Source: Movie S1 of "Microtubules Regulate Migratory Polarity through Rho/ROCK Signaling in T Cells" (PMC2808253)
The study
The authors use drugs that stabilise or depolymerise microtubules, or that inhibit ROCK kinases, on cultured human T cells (CCRF-CEM, an acute T lymphoblastic leukaemia line), and test what microtubules and Rho/ROCK signalling do in cell shape and movement.

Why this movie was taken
It is the control without any drug (labelled "control"), for comparison with movies of taxol- and nocodazole-treated cells. Cells were plated on a dish coated with the integrin ligand ICAM-1, non-adherent cells were removed after 5 min, and the cells were stimulated with 1 nM of the chemokine CXCL12 (SDF-1α). The exact moment of CXCL12 addition relative to the first frame is not stated. Single panel, greyscale transmitted light, no fluorescent marker. One frame every 15 s, 100 frames; the printed clock runs from 0 to 24 min. Filmed at 37°C. No scale bar is visible in the frames supplied.

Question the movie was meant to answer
How do the shape and position of untreated T cells on ICAM-1 behave over time with CXCL12, and do all cells behave alike?

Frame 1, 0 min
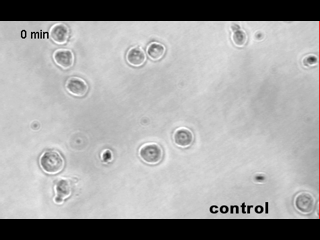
These CCRF-CEM leukaemic T cells are attached through the integrin LFA-1 to an ICAM-1-coated dish, and most have not yet polarised. From other work on T cells, CXCL12 acts through its receptor CXCR4 and G proteins to raise integrin adhesiveness and drive Rac-dependent actin assembly into a flat leading lamellipodium. RhoA and ROCK activate myosin II, which contracts the cortex and pulls in the rear, often a knob-like uropod. Microtubules can restrain Rho signalling by holding the activator GEF-H1, so this untreated control sets the baseline for shifting that balance with drugs.

Most cells are still round or slightly oval, with a smooth, bright edge, as expected when cortical tension dominates and the cell has spread little. Two already differ. The cell at lower left carries a compact knob at one end and a faint, thin veil at the other, probably a uropod and a lamellipodium. The upper-right cell, near the top, bears a small folded projection at one end, which could be a ruffle or a uropod. They may have responded sooner, or been polarised before CXCL12, whose timing is unknown; one frame cannot show whether they move. The small, dark, condensed bodies are probably dead cells or fragments. The population therefore starts out mixed.

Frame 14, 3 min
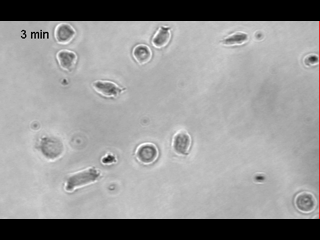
The T cells are breaking symmetry one by one, and the adherent population is splitting into migrating, spreading and still-round cells. The lower-left cell settles the earlier question: its veil spread forward, the body followed by more than a cell diameter, and the knob trailed before largely merging into the now elongated cell. This supports lamellipodium in front and uropod behind, probably Rac-driven actin assembly coupled to Rho/ROCK-myosin contraction.

The lowest of the three upper-left cells polarised fastest, going from near-round to elongated within roughly half a minute and then moving about one round-cell diameter toward its thin, spiky end. Such a switch suits rapid actin remodelling better than new gene expression. The large cell above the first migrant instead put out small projections, lost its bright rim and shifted about half a diameter, so it has probably flattened through LFA-1 adhesion. The upper-right cell took up its folded projection within half a minute, then elongated along a new direction with little net travel.

Two more cells began to polarise at about 2–3 min: the central cell's right neighbour became oval with a ruffled lower end, and the upper cell of the top pair elongated away from its partner. The central cell made only tiny, brief projections, and the lower-right cell stays round. Responses differ despite the shared dish; contact, receptor level or viability could explain this.

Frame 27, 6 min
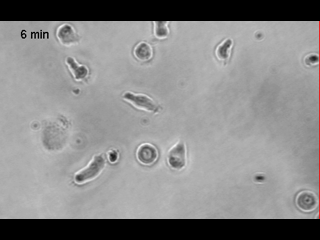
More of the T cells have crossed from polarising to crawling, and they head in different directions: some down and rightward, the lower-left cell up and rightward, the upper cell of the top pair partly out through the top edge. This suits chemokinesis, as expected if CXCL12 surrounds each cell evenly.

The early fast migrant hesitated for about a minute with a thin spike in front, then drew its rear into a narrow, dense knob, and speeded up by about the same time. Probably ROCK-driven myosin contraction released LFA-1 adhesions behind while actin pushed ahead. The cell below the upper-left corner now repeats that shape, with bulky front and narrow tail, and the neighbour right of the central cell moves toward its broad end. The upper-right cell turned.

The large spread cell flattened further and ruffles along its upper margin. Its rear edge also followed by about a third of a cell diameter, so it is creeping toward the ruffles, and protrusion probably exceeds contraction there.

The central cell again extended small projections, then rounded, so it probably could not stabilise a front.

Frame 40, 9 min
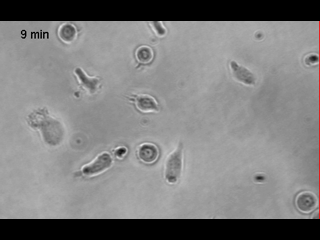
The T cells are showing that polarity is reversible: some consolidate a front while others lose theirs. The upper-right cell first pushed out competing projections, then kept one. By about 8 min it had flattened ahead of a narrow knob, and it crawled roughly a body length away, probably because one Rac-driven front outcompeted the rest and myosin tension stabilised the uropod. The tailed cell below the upper-left corner still advances, front and tail together, though its front widens and branches. The central cell's right neighbour crawled about half a cell diameter behind its broad front.

The early fast migrant has stalled. Its front barely advanced while its rear shortened, leaving thin retraction fibres, probably membrane still anchored through LFA-1. Contraction thus continued as protrusion weakened. The lower-left cell also leaves a thin tail as it advances, and the dark body ahead moves with it, probably pushed or stuck to it.

The large spread cell extends a ruffled lobe by most of a cell diameter while its rear follows only about a quarter, so it stretches as it creeps. The upper-left corner cell rounded up, and the cell near the top made only transient projections. The top-pair cell that had reached the top edge slid part-way back with a blunt, narrow end. The central and lower-right cells stay round.

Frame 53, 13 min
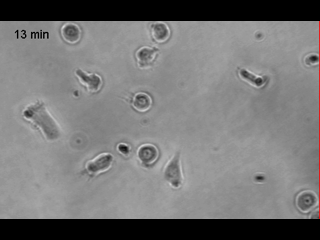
The T cells are swinging back toward contraction: several migrants slow or round up while others protrude without travelling. The early fast migrant lost its pointed front and became round within about a minute. Its retraction fibres stayed, so LFA-1 probably still tethers membrane there while cortical myosin tension takes over. The lower-left cell shortened as its rear drew in, its front barely advanced, and the dark body is now separate. The tailed cell below the upper-left corner repeatedly reshaped its front, but its tail stayed put, so its advance has stalled.

The upper-right cell crept less than a body length, becoming narrower and less flat. The cell near the top held a spike for a minute or more, then lost it to a broader, irregular edge. The large spread cell elongated and kept ruffling, creeping less than half a cell diameter. At the top edge, the former upper cell of the top pair, which never fully left view, ruffled briefly, drew in its blunt end and came back into the field as a round cell. Its outward crawl was therefore reversed.

CXCR4 desensitisation might contribute, but the unsynchronised changes favour each cell's own Rac–Rho balance.

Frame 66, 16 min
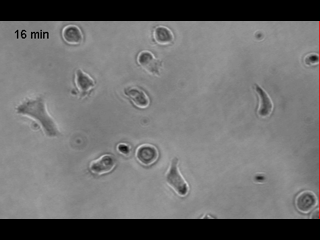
The T cells are re-forming fronts, so the contractile phase of the last interval was reversible. The early fast migrant shows this best: after rounding it put out a brief projection on one side, withdrew it, and then elongated toward the upper left, near its old retraction fibres. The new elongation lies roughly along its old line of travel but protrudes from the former rear. The cell kept its ability to polarise and probably swapped front for back, which argues against lasting CXCR4 desensitisation in this cell.

The upper-right cell resumed crawling, covering more than a round-cell diameter with a broad front and narrow trailing tail while turning downward. The neighbour right of the central cell first fanned out, then narrowed behind an advancing dense front, as if actin spreading came before myosin-driven retraction. The cell near the top held a protrusion for more than two minutes, first ruffled, then compact, then flat, with little body movement.

The large spread cell widened its ruffling margin while its opposite end hardly moved, probably held by LFA-1. The tailed cell below the upper-left corner drew in toward its tail and formed new spikes. The central and lower-right cells remain round.

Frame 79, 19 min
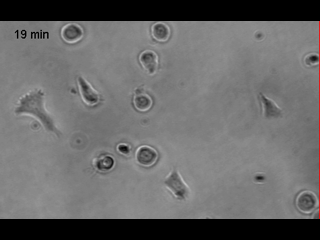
The T cells are sorting again into cells that settle on one front and cells that lose theirs. The tailed cell below the upper-left corner, previously stalled, tried several spikes and then became a smooth wedge with one blunt front opposite its tail. The tail also moved forward by about a quarter of a cell diameter, so myosin-driven retraction is probably coupled to protrusion again. The upper-right cell crept forward, its front swelling and narrowing before flattening into a fan ahead of a pointed rear.

The early fast migrant first shortened, then at about 17–18 min pushed out a long, thin protrusion that swung from upper left to straight up. By 19 min it had withdrawn all but a small spiky remnant and was round again. This was a second attempt at a front, but the body did not follow, so protrusion probably lacked traction or a retracting rear. The lower-left cell gathered its front part into a dense, rounded body, leaving fine fibres behind, probably as cortical tension overcame adhesion. The cell near the top narrowed and partly drew in its flat lobe. The central cell's right neighbour kept creeping, its rear drawing in faster than its front advanced.

The large spread cell gathered a dense mass in its front for about a minute, perhaps folded ruffles, then flattened again with almost no travel. The central and lower-right cells stay round.

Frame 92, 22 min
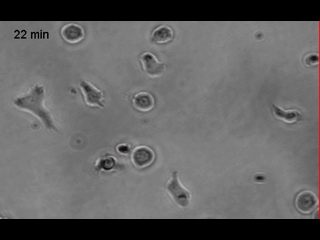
The T cells can rebuild a front soon after rounding, but not every new front lasts. The lower-left cell pushed thin projections out from several sides, then kept one flat veil opposite its old retraction fibres. Its dense body barely moved, so Rac-driven protrusion has probably restarted without effective traction. The cell near the top became round, extended a spike at about 21 min, and then spread a broad lobe opposite a compact knob, probably a uropod. The early fast migrant protruded toward its old fibres but rounded again within about a minute, so cortical tension probably won.

The upper-right cell kept its polarity, crawling up to a body length as its fan narrowed and its rear followed. The central cell's right neighbour advanced its front while its rear thinned into an anchored neck.

The large spread cell lost its ruffled margin late in the interval, leaving two points with a concave edge between them, as expected if contraction pulled against remaining LFA-1 adhesions. The central and lower-right cells stay round.

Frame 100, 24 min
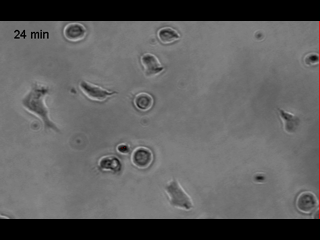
The T cells end the movie still switching between protrusion and contraction, each on its own schedule. In the central cell's right neighbour, the front widened and flattened, and then the anchored neck shortened over roughly the last half minute, probably as myosin tension broke rear LFA-1 adhesions. The upper-right cell stretched, pulled in its rear and spread a new fan, turning downward again.

The tailed cell below the upper-left corner resolved several spikes into one pointed front. Its tail stayed put, so it lengthened and swung round without crawling away. The lower-left cell's veil briefly enlarged, then collapsed within about 30 s; the cell rounded before a small folded protrusion appeared. The large spread cell regained ruffles and drew in its left-hand point, so its earlier margin loss was temporary. The cell at the top edge put out a pointed front again.

The early fast migrant, central and lower-right cells remain round. Untreated cells therefore do not behave alike: six of the eleven intact cells end roughly two to five cell diameters from where they began, and the rest within about one. Few coupled front and rear well enough to keep travelling throughout, probably reflecting cell-by-cell Rac–Rho balance.

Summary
These T cells probably crawl by joining LFA-1 adhesion to ICAM-1, Rac-driven actin protrusion in front and Rho/ROCK-myosin contraction behind. At 0 min most were round, though two already carried projections, one of them probably a uropod. By 3 min several had polarised. By 6 min the early fast migrant had travelled about three round-cell diameters, narrow knob trailing, while the large cell had flattened and ruffled. Around 9–13 min several migrants stalled or rounded; the fast one stayed put from then on, despite new protrusions. A cell that had crawled partly out of view at the top edge came back and rounded. From 16 to 24 min some cells rebuilt fronts: the upper-right cell and the central cell's right neighbour advanced repeatedly, whereas the lower-left cell's new veil collapsed.

Six of eleven intact cells ended roughly two to five diameters from where they began, including the large spread cell. Travel was therefore common; sustained travel was rare. The cells switched without synchrony, which suggests local, reversible control of protrusion and contraction, but no signalling molecule was imaged.

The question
Untreated cells do not behave alike. The upper-right cell moved furthest, about five diameters (0, 6, 13, 19 and 24 min). The fast migrant polarised, ran, then rounded (6 versus 13 min). The right neighbour crept forward in every interval, about three diameters in all. The large cell spread and ruffled while moving nearly three diameters, ever more slowly (0–24 min), and the central and lower-right cells stayed essentially round and in place throughout.

The movie answers clearly that shape and position vary between cells and within one cell over time. It answers only partly how cells respond to CXCL12: addition time is unknown, no unstimulated cells are shown, and about a dozen cells cannot give reliable proportions. It cannot test the roles of microtubules or ROCK by itself.

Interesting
First, the fast migrant stopped and did not travel again for about 11 min while other cells still moved. It was not inert: for about 3 min (roughly 16–19 min) it pushed protrusions out of its former rear and then upward, but its body did not follow. It may have lost a stable front, or its old adhesions may hold it. The stop is certain; its cause is not. Imaging a RhoA activity sensor together with labelled LFA-1 could separate these.

Second, the large cell spread very thinly and kept ruffling, and its progress fell from about a diameter in the first 6 min to about a third of one in the last 5. It may have strong adhesion or weak contraction, perhaps related to its large initial size or cell-cycle stage. I am confident of the shape and slowing, unsure of the reason. Interference reflection microscopy, a myosin reporter and a cell-cycle reporter would test this.

Third, the tailed cell swung its front around a nearly fixed tail, and the right neighbour's anchored neck shortened late. Rear release may limit travel and allow turning. Myosin is not the only candidate: in other T cells on ICAM-1, blocking the protease calpain leaves the trailing edge attached and the cell elongated [PMC2994845]. I am moderately confident. Lowering ICAM-1 density, or cutting the tail with a laser, should free such cells if this is right.

